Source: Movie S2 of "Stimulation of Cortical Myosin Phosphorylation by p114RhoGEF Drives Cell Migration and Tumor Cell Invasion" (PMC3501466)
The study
The authors use siRNAs to lower the amount of p114RhoGEF, a protein that activates RhoA and binds non-muscle myosin IIA, in cultured human cells. They then examine cell movement in epithelial sheets and in single tumour cells, on different surfaces and in gels.

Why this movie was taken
It is part of the single-cell migration tests. The cells are MDA-MB-231, an invasive human breast cancer line, transfected with siRNA against p114RhoGEF and plated on plastic dishes without any matrix coating. Companion movies show cells given control siRNA (Movie S1) or siRNA against another RhoA activator, GEF-H1 (Movie S3). This is a single grey-scale, transmitted-light view with no fluorescent marker, taken with a 10x objective. It has 100 frames covering 6 hours, so about 3.6 min per frame if evenly spaced. No clock or scale bar is visible in the first and last frames.

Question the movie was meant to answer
What shapes do single cells treated with p114RhoGEF siRNA take on an uncoated surface, and how, and how far, do they move over several hours?

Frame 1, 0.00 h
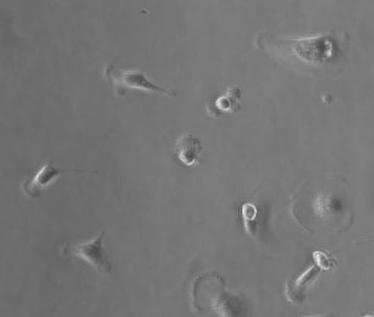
These isolated MDA-MB-231 cells are breast carcinoma cells of a mesenchymal type, which normally crawl by coupling two machineries. Actin polymerisation, promoted largely by Rac, pushes out a thin lamella at the front, while RhoA, through ROCK and myosin IIA, tenses the cortex and pulls in the rear. p114RhoGEF supplies part of that RhoA activity, so its siRNA tests whether cells can still shape themselves and move with less of it. On uncoated plastic they probably grip only adsorbed serum proteins and matrix they secrete themselves.

The population starts out sparse and very mixed. Several cells already look polarised: one tapers from a broad, ruffled end to a narrow tail, and another has a blunt lamella opposite a long, hair-thin process, probably a tail or retraction fibre left by earlier movement. A third is triangular, with competing corners. Others have flattened into wide, thin sheets around a thicker cell body, one nearly all the way round, suggesting spreading without a single front. A few are compact and phase-bright, so thick and weakly spread; knobbly outlines on some could be blebs, debris or dying cells.

Direction and speed cannot be read from one frame, nor can these shapes be credited to the knockdown without the control movie.

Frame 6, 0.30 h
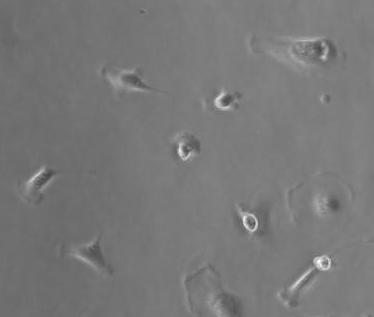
The cells are actively remodelling their edges, but over 18 minutes most bodies barely travel. The large polarised cell pushes its front lamella farther out than its rear follows, so it lengthens. The tapered cell does the reverse: its tail pulls in faster than its front advances. The cell with the hair-thin process edges forward while the far end of that process stays put, confirming a trailing, still-anchored tail. Rear contraction therefore works in some cells, presumably through remaining RhoA–myosin activity.

The small rounded cell moves fastest: within about 7 minutes its body slides into its own short process, then a thin extension appears behind it, either a stretched attachment or a new protrusion. The disc-like cell shifts its rim around a nearly stationary nucleus, and the lamella at the bottom expands and turns angular, so spreading is uncoupled from displacement. The knobbly outlines of compact cells keep changing, favouring blebs or ruffles over debris.

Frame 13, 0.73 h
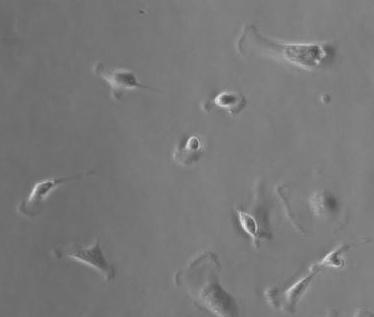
The cells are shifting from compact shapes to spread ones, and protrusion still outruns body movement. The small rounded cell near the disc-like cell stretches into a spindle by about 0.5 h and sprouts ruffled extensions at its lower end. The bright round cell touching the rod-shaped one flattens along its own thin process. As the rod's broad front advances the other way, the contact between them is drawn into a narrow link.

The lower of the two compact central cells carries its lamella around itself. Mostly between about 0.42 and 0.61 h, the lamella moves stepwise from above the body, past one flank and beneath it, while the body slides round the other way; by 0.73 h this amounts to nearly half a turn. Lateral spread of a protrusive zone, probably Rac-driven, would produce this. Weak rear-defining contractility could allow it, but so could ordinary turning.

The disc-like cell concentrates a straight edge on one side while its nucleus stays put. The large polarised cell fans out its front and narrows behind it, its rear barely moving. In the lowest cell the body now follows its lamella slightly.

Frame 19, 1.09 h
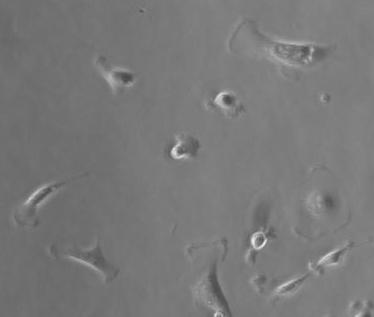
Contractility and adhesion are now shifting abruptly in some cells, while others settle on one front. The small rounded cell, lately a spindle, rounds up between about 0.79 and 0.85 h and stays round, with small knobs. So quick a collapse suggests lost grip plus cortical tension, presumably from remaining myosin activity. Mitotic rounding is possible, but this cell was round before.

The lower compact central cell keeps carrying its lamella around its body in the same sense, from beneath it, up one flank and over the top to the other side, more than half a turn in 22 minutes and fastest around 0.97–1.03 h. So persistent a rotation points to a laterally travelling protrusive zone, though it cannot be pinned on the knockdown. The disc-like cell's straight edge slides beneath its stationary nucleus by about 1.0 h, the same sort of lateral shift in a much flatter cell.

By contrast, the lowest cell withdraws a side lobe as its front squares off and its neck narrows. In the large polarised cell the nuclear region now follows the front, stretching the anchored rear into a tail. The tapered cell loses its hair-thin tail by about 0.9 h, yet its body barely advances.

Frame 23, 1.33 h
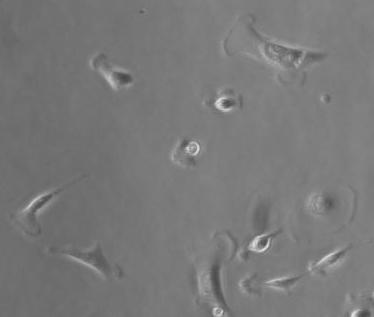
The cells keep protruding readily, but many re-aim their fronts instead of holding one. The lower compact cell's lamella goes on circling in the same sense, about half a turn, with the body rounding up near 1.27 h, until body and lamella have traded sides. Since the start it has completed more than one full turn, as expected if a protrusive zone, perhaps Rac-driven, migrates with no stable rear to confine it.

The lowest cell gives up one corner of its square front between about 1.21 and 1.27 h, keeping a curved lamella that turns toward the rounded cell. That rounded cell re-extends a thin process and becomes teardrop-shaped without dividing, which makes mitotic rounding unlikely. The disc-like cell moves its rim from beneath the nucleus to a crescent on the far side, its nucleus still fixed.

Directed movement does persist: in the large polarised cell front, nucleus and tail all advance, so its rear is releasing. The former rod-shaped cell, now a spindle, advances its ruffled front while a thin link still joins it to its partner, the once bright round cell that has itself become rod-shaped.

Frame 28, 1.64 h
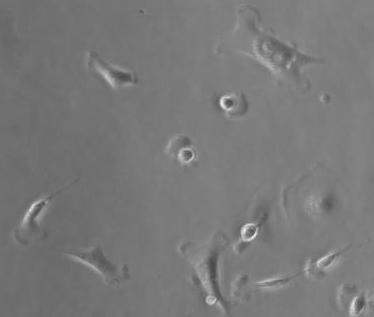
Most cells keep relocating their fronts, while a few translocate steadily. The lowest cell withdraws the lamella nearest the rounded cell by about 1.5 h as a lobe opens on its far side. Contact inhibition is possible, but the near corner has partly returned by 1.64 h, while the body moves forward and draws out a tail. A small phase-bright sphere, in view since about 1.0 h, rides along on its rear. The rounded cell collapses its teardrop tip by 1.39 h, then slides and regrows processes at both ends, so its grip and cortical tension seem to cycle.

The disc-like cell lets its crescent fade and rebuilds a rim over the upper side by 1.52 h, which then slides to the flank facing the rounded cell, its nucleus still fixed. The two compact central cells again push their bodies to one side of a crescent-shaped lamella.

The large polarised cell loses one front corner, extends the other and spreads sideways; its tail tip now barely moves. In contrast, the tapered and triangular cells bring their rears forward, so enough contractility remains for coupled crawling, presumably through residual RhoA–myosin activity.

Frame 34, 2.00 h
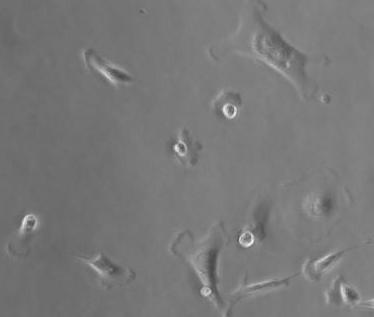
Protrusion in the two compact central cells now circles the cell body instead of holding one front. The upper cell's lamella passes from one flank, beneath the body and up the other side, about two-thirds of a turn in 22 minutes, and the lower cell's sweeps the same way through a smaller arc, continuing the sense it has kept since the start. Neither travels far. This continuous sweep supports a lateral protrusion wave, probably Rac-driven actin.

Contractility is clearly present. The long-tailed cell beside the triangular one reels in its tail by about 1.76 h, then its body rounds up while the front lamella creeps on, so rear release brings only a modest advance. The rounded cell loses its lower process by 1.88–2.00 h and is left nearly spherical.

The large polarised cell withdraws its tail spike, yet an adjacent corner spreads. The disc-like cell's crescent fades and a rim appears across its fixed nucleus. The spindle cell narrows as its front reaches the lowest cell's tail, possibly contact inhibition.

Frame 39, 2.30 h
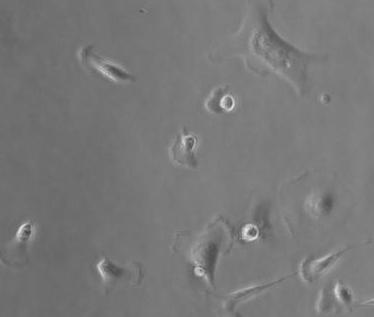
Rear release and front advance couple well in several cells over these 18 minutes. The lowest cell merges its separate front lobes into one broad lamella by about 2.18 h, pulls in its long tail and moves its body forward, shortening overall. The triangular cell withdraws its thin tail within minutes and thickens at the rear as its front edges on. The formerly long-tailed cell now moves its body after its lamella. Enough contractility therefore remains for crawling, probably through residual RhoA–myosin activity.

The compact central cells still circulate protrusion without travelling far, but in opposite senses. The upper cell has reversed, and its lamella backs up by about a sixth of a circle; the lower cell keeps its original sense, sweeping under its body by about 2.18 h, then pauses. After some two and a half turns one way the lower cell has a persistent handedness, but the reversal next door shows that handedness is not imposed on all cells.

The disc-like cell swaps its rim to the side facing the rounded cell by 2.24 h, its nucleus still fixed. The large polarised cell opens a side lamella below its nucleus, with little displacement.

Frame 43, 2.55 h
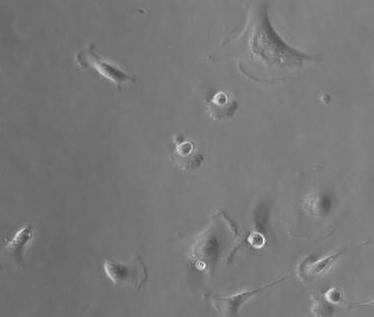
Tail release is now widespread, yet much of the protrusion still only re-aims the cells. The spindle cell thins its link toward the rod-shaped cell to a fine thread, which still ends beside that neighbour at 2.55 h, and broadens its opposite end. The rod-shaped cell pulls in its own long tail, leaving a small remnant that is probably a retraction fibre. The triangular cell moves its body along with its front. Residual RhoA–myosin activity could explain this pulling, though loss of adhesion would help too.

The large polarised cell steadily fills the concavity below its nucleus with a broad lamella, while its side arm thins and a lower corner disappears; the nucleus barely moves, so its front is being redirected. Both compact central cells again sweep protrusion beneath their bodies in the same sense, the upper one through about a third of a turn, fastest after 2.48 h. The lower one only begins to turn back, its first reversal, so even its handedness is not fixed.

The formerly long-tailed cell collapses its fan between 2.42 and 2.48 h. The neighbour below the rod-shaped cell rounds up, perhaps from weak grip under cortical tension.

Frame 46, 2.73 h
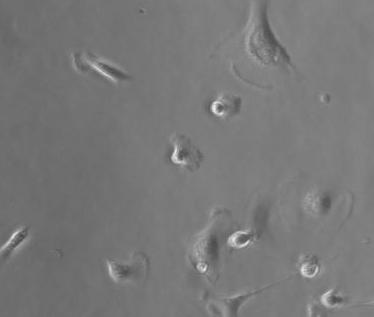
Contact now appears to steer two cells. The rounded cell slides toward the lowest cell's broad lamella, touches its edge by 2.61 h and elongates with a short process trailing. The lamella collapses where they meet, leaving a narrow lobe on the lowest cell by 2.73 h. This fits contact inhibition, but the withdrawing lamella may also have dragged a weakly attached neighbour along.

Sudden shortening hits the rod-shaped cell: between 2.61 and 2.73 h it loses its crescent front and rounds up, while the cell below starts to respread. Cortical tension overcoming weak grip probably explains the rounding; early mitosis is possible. The spindle cell's thin process still ends almost against it.

The large polarised cell pulls in its side arm, concentrating protrusion in the lamella below its nucleus. Both compact cells continue circulating protrusion in the same sense, the reverse of the lower cell's earlier turns, and the disc-like cell regains a side rim around its fixed nucleus.

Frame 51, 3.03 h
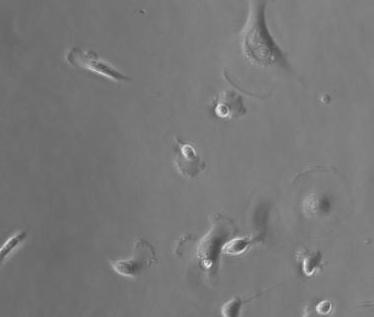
Protrusion keeps being re-aimed, and the disc-like cell now shows the travelling pattern of the compact cells plainly: its rim passes from one flank to the top in about 15 minutes around a fixed nucleus. This resembles the slide of its edge beneath the nucleus near 0.8–1.0 h and would fit a lateral actin wave. The two compact cells part again: the lower one resumes its original sense, while the upper one finishes a short reverse turn by about 2.85 h and then starts back.

Contact leaves a mixed result. The lowest cell loses its narrow lobe by 2.85 h and spreads a broad lamella away from the rounded cell, as contact inhibition predicts. It then withdraws most of that sheet and protrudes again near the neighbour, without separating, while the rounded cell lengthens between this contact and its trailing process.

The rod-shaped cell respreads into a ruffled crescent without dividing, making mitosis unlikely; the cell below it rounds up. The spindle cell collapses its two-lobed front by 2.85 h, its process thinning to a probable retraction fibre. The large polarised cell steadily advances its new front, its nucleus following slightly.

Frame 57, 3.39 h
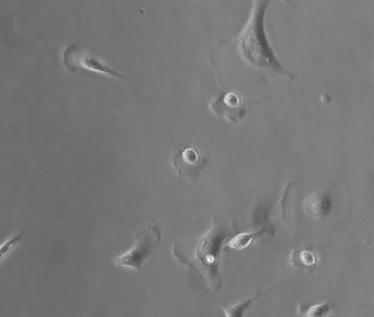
Protrusion keeps circulating in some cells, but steering and displacement remain separate. The upper compact cell carries its lamella from above, around one flank and beneath its body by 3.27 h. The disc-like cell's rim slides from the top to the upper flank by 3.15 h and fades, while a faint arc opens beneath the fixed nucleus; a stronger rim then stands on the flank facing the rounded cell from 3.33 h. A lateral actin wave or a second protrusive site could give this sequence. The lower compact cell instead holds its lamella until about 3.33 h yet barely travels, then loses its short tail and rounds up. A stable front alone is therefore not enough for crawling.

The large polarised cell loses the edge below its nucleus and keeps one on its flank; touching the upper compact cell may have redirected it. The lowest cell narrows beside the rounded cell and extends below, as contact inhibition predicts, though a thin link persists.

The tapered cell advances front and tail together, so some contractile coupling remains. The cell below the rod-shaped one re-elongates by 3.09 h without dividing.

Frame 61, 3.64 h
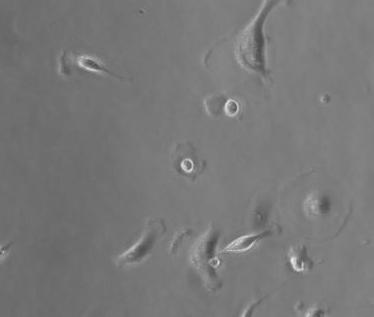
Protrusion circulates again in both compact central cells, now in the same sense. The lower cell's lamella travels from beneath its body, around one flank and over the top in about 15 minutes, while the upper cell's moves only a quarter turn; neither goes far. The lower cell's stalled front at 3.3 h was therefore a pause, as expected of an actin wave that can restart. The disc-like cell loses its crescent facing the rounded cell after 3.52 h and regains a thin rim elsewhere, its nucleus still fixed.

The large polarised cell pulls in its lower corner, mostly at 3.58–3.64 h, as its flank lamella spreads and parts from the upper compact cell. This supports that flank as its new front. The lowest cell spreads a broad sheet away from the rounded cell until about 3.52 h, then draws much of it back. Contact inhibition could bias that protrusion without sustaining it, and the rounded cell stretches into a spindle.

The tapered cell advances its front over an anchored, thinning tail, so its earlier coupling was temporary.

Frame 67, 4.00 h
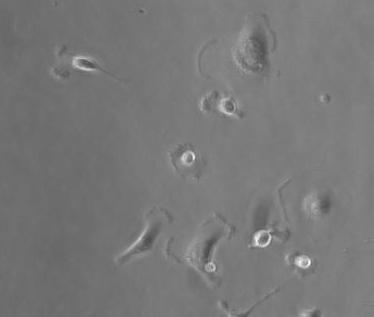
Stored tension is released abruptly in two cells. The large polarised cell holds its long process, which reaches out of view, until 3.82 h, then pulls it in within about 4 minutes and becomes compact. Its nucleus barely moves, so the retraction reshapes the cell rather than propelling it. The rounded cell, drawn into a spindle, loses its thin attachment to the lowest cell between 3.94 and 4.00 h, and its body rounds up toward the disc-like cell. Both suggest adhesions giving way under cortical tension, presumably from residual RhoA–myosin activity; elastic recoil would look similar.

Protrusion still circulates elsewhere. The disc-like cell sweeps its rim over the top to face the rounded cell in about 20 minutes, its nucleus fixed. The lower compact cell carries its lamella beneath its body by 3.88 h, then respreads around it, whereas the upper one holds its lamella on one side without advancing.

The lowest cell joins its separate ruffles into a broad sheet and withdraws its lower end before the neighbour detaches. The tapered cell's front splits into two lobes over an anchored tail, stalling its advance.

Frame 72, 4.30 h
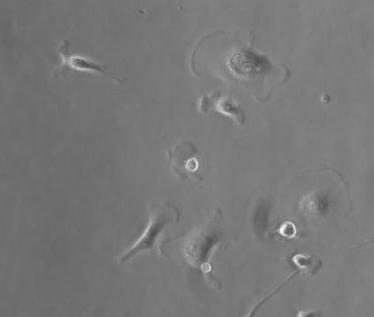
Competing protrusions are being resolved in some cells and multiplying in others. The tapered cell loses its lower front lobe by 4.30 h and draws its body toward the surviving one, its tail still anchored; one lobe probably wins limited actin or tension. The large polarised cell does the opposite. Having retracted its process, it widens the flank lamella and adds lobes on the far side and below after 4.12 h, around a little-displaced nucleus, so that flank was not its sole front.

The rounded cell glides about one and a half body widths toward the disc-like cell, staying round and without a broad lamella, so remaining attachments or recoil most likely pull it. At 4.00–4.12 h the disc-like cell's straight facing edge reaches it, and the two touch. That edge then withdraws and fades as another rim spreads across the top and far flank; contact inhibition or its usual circulation would fit.

The lowest cell collapses its upper sheet mainly after 4.18 h, while the rod-shaped cell moves its lamella away from the spindle cell's process.

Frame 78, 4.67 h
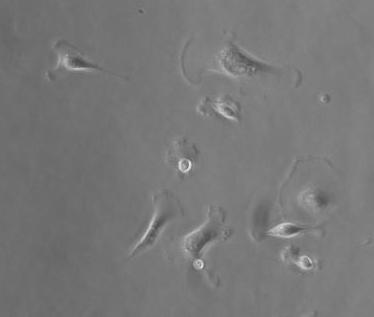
The cells now respread where tension had just collapsed them, and withdraw protrusions elsewhere. The rounded cell puts out a process at each end from 4.36 h and is a spindle by 4.48 h, its body nearly stationary. It did not divide, so the rounding was reversible, as expected if grip fails and re-forms under cortical tension.

The disc-like cell swings its rim from the far flank over the top and down beside this neighbour. That favours circulating protrusion over the contact inhibition I suggested earlier.

The large polarised cell merges its lower and side lobes into one sheet, then collapses it after 4.55 h to a narrow arm, while the opposite lamella inches outward. The lowest cell drops the sheet facing its elongated neighbour by 4.55 h and builds a squared lobe on top; contact inhibition is possible there. The thin process reaching the rod-shaped cell detaches and disappears by 4.55 h, as that cell ruffles on the vacated side. The tapered cell regrows its lower lobe, so its competition was not settled.

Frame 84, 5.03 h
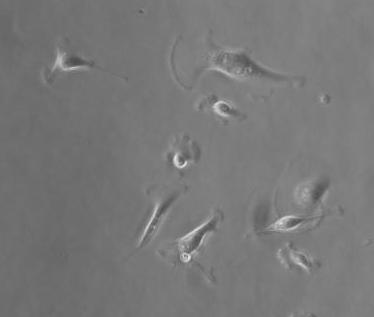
Polarity is consolidating in some cells, while others dismantle a front. The large polarised cell pushes its crescent-shaped flank lamella steadily outward and narrows the opposite arm into a tail by 4.85 h, but its nucleus follows only slightly, so protrusion still outruns translocation. The slender cell beside the lowest cell draws its rear forward, leaving a faint probable retraction fibre as its front edge advances, so enough contractility remains to pull in a rear. The lower compact cell moves its lamella round to the top by about 4.8 h and then keeps it there, pausing its circulation.

The lowest cell loses its squared top lobe by about 4.85 h as a curved lamella opens at its other end, which partly fades by 5.03 h. Competition between protrusions would explain this reversal.

The disc-like cell loses its upper rim after 4.85 h, and its nucleus shifts about a third of its width away from the elongated neighbour, which extends a process along its lower side. Contact inhibition, a push or ordinary rim turnover could explain the change. The small cell below flattens and ruffles without dividing, another reversible rounding. The tapered cell's upper lobe thins over its still-anchored tail.

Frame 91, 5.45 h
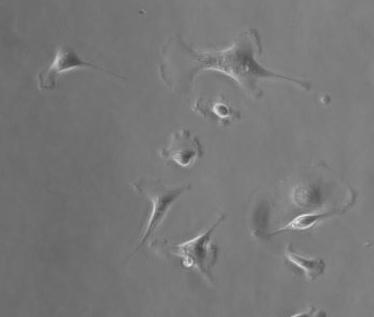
Protrusive activity is appearing at new places along the sides of several cells, while one cell gains a clear front and rear. In the disc-like cell a second rim opens on the upper far side at 5.21 h while the rim facing the slender cells is still present; the old one is gone by 5.33 h and the new one shifts to the far flank. Two rims at once fit competition between protrusive sites better here than one travelling wave. The lowest cell's top lobe spills sideways at 5.21 h, breaks into ruffles, then moves down the flank by 5.45 h, leaving a thin, pointed tip.

The small cell below the disc-like cell instead drops its rear ruffles after 5.33 h and becomes a wedge, its body shifting slightly toward its broad front. Residual RhoA–myosin tension could define that rear.

The large polarised cell advances its crescent but opens another lobe above and a corner below from about 5.33 h, over a still-anchored tail, so its single axis does not last. The lower compact cell still holds its lamella on one side, as since about 4.8 h, and flattens behind it without moving off. The tapered cell keeps only its lower lobe, tail still anchored.

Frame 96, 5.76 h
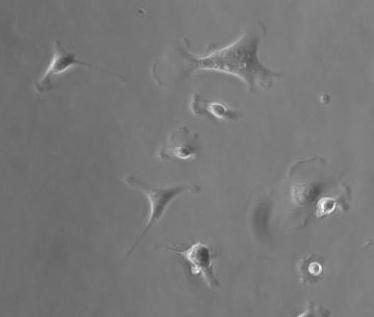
Stored cortical tension is winning over grip in several cells. The wedge-shaped cell below the disc-like one holds its shape until 5.58 h, is nearly round by 5.64 h and fully round inside a thin skirt by 5.70 h, so the front–rear axis I described was short-lived. The disc-like cell's spindle-shaped neighbour loses its long process between 5.70 and 5.76 h as its body snaps toward its opposite end and balls up. The lowest cell drops its pointed tip by 5.58 h, briefly extends a lower lobe, then compacts. Residual RhoA–myosin activity or elastic recoil after detachment could drive these collapses; both small cells have rounded before without dividing, so mitosis is less likely.

The large polarised cell reels in its tail, mostly from 5.52 to 5.64 h, yet its nucleus barely moves. Rear release again reshapes more than it propels. The upper compact cell consolidates its ruffles into one lamella opposite a narrow rear, a new polarity without much travel yet.

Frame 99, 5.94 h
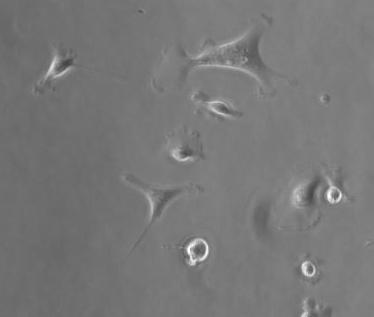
Cortical rounding now reaches the lowest cell, one of the bigger ones: it drops its lower lobe by 5.82 h and is almost spherical by 5.88 h, keeping a fading retraction fibre. The small bright body at its edge is the sphere it has carried since about 1.0 h, not a new bleb. Loss of grip under residual RhoA–myosin tension could explain the rounding, but a fuller rounding than any it showed before makes mitotic entry a real possibility; no division is visible yet.

The disc-like cell spreads a new rim below its nucleus from 5.82 h as its upper rim fades. The two rims briefly coexist, so a second protrusive site competing with the first fits better here than a simple travelling wave. Its rounded neighbour moves away from the nucleus and extends a thin process, while the small round cell below loses its skirt without respreading.

The large polarised cell extends corners opposite its crescent, its nucleus hardly moving. The upper compact cell's lamella shrinks to a knob by 5.82–5.88 h, so its new polarity was brief.

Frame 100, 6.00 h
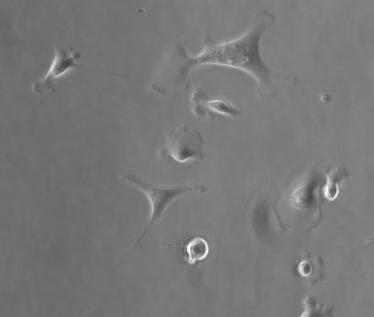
Protrusion resumes in several cells within about 4 minutes, so recent collapse has not shut down actin assembly. The upper compact cell reopens its knob into a ruffled lamella opposite its narrow rear, and the lower one fans out a wider veil; neither body moves much. The disc-like cell extends its lower rim up one side with a straight new edge, around a nearly stationary nucleus. This continuity favours lateral spread of an existing protrusive zone, though it doesn't exclude competition.

The disc-like cell's rounded neighbour lengthens into a teardrop with a thicker process. The small cell below spreads a veil on one side as its body shifts the other way, so its rounding is again reversible. The lowest cell stays spherical. Dividing cells in the control and GEF-H1 movies stayed round for about 0.6 h and reached much the same size, so some 7 minutes of rounding leaves mitosis or lost grip open.

Over six hours, these cells have protruded readily and often re-aimed, with some coupled crawling but several bodies travelling little. Whether p114RhoGEF loss causes this cannot be read from these cells alone.

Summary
MDA-MB-231 cells crawl by pushing out actin-rich lamellae and using RhoA–myosin tension to release the rear. Here protrusion stayed active for six hours after p114RhoGEF siRNA, but was often re-aimed. The lower compact cell carried its lamella round its body about two and a half turns in one sense by 2.2 h, briefly reversed (2.3–2.7 h), made more than another turn from 3.4 to 4.1 h, then held its lamella on one side from about 4.8 h. The upper compact cell turned both ways. The disc-like cell repeatedly swept or re-opened its rim while its nucleus drifted about one nuclear width in all, mainly in the first hour and at 4.4–5.2 h. Tails retracted in several cells (2.0–2.6 h), and the large polarised cell pulled in a long process within about 4 minutes after 3.82 h. Small cells repeatedly rounded and respread, as if grip failed under cortical tension and then re-formed. Contractility was therefore not abolished, presumably through residual RhoA–myosin activity.

Slow crawling nevertheless added up in several cells. The lowest cell became spherical by 5.88 h, with no division by the end.

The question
Partly answered. Shapes are mixed and changeable: tapered, triangular, disc-like, compact with crescent lamellae, spindle and round (compare 0.00, 1.64, 3.03 and 6.00 h). Movement comes from lamellar advance with intermittent tail release, plus abrupt slides in small cells. Net distances vary: the compact cells end less than one body width from their start; the large polarised and tapered cells shift about one cell length; the triangular cell, which becomes the slender one, nearly two of its own lengths; the small rounded cell five or more body widths; and the long-tailed cell at least two body lengths before leaving the view at about 3.8 h. Without a scale bar, speeds remain relative.

The control movie shows a comparable mix of shapes, re-aimed protrusions and rounding, in a more crowded field. A rough count gave similar one-hour displacements here and in the control, a little under one small-cell body width, and less in the GEF-H1 movie, which also has compact cells shifting lamellae almost on the spot. One field each cannot establish or exclude an effect of the knockdown; that needs more fields, careful tracking and confirmed depletion.

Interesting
1. Circulating lamellae in the compact cells could be lateral actin waves in cells with no stable rear. I am confident of the sweep, much less of the mechanism. In this cell line on collagen, blocking ROCK, which acts below RhoA, gives several competing lamellae, poor tail retraction and shorter migration (PMC7380942), so lowered RhoA signalling could contribute. In fish keratocytes travelling protrusion waves appear on strongly adhesive surfaces (PMC3086868), so adhesion is another candidate. A Rac or actin biosensor with TIRF, in control and knockdown cells with siRNA-resistant rescue, would test it.

2. Reversible rounding in small cells could mean weak adhesion under tension. Moderately sure: the small rounded cell stayed round for much of 1.9–2.6 h without dividing, as long as the 0.6 h that dividing cells stay round in the companion movies, but it was smaller than those. The lowest cell's sphere matches them in size, so mitosis stays open there. Paxillin and myosin imaging, ROCK inhibition, matrix coating and a chromatin marker would separate these.

3. A bright sphere stays with the lowest cell from about 1.0 h to the end and forms the knob on its rounded outline at 6.00 h. It could be attached cell debris or a body being engulfed. The association is clear, its identity unknown. Membrane dye, annexin V and confocal sections would tell.

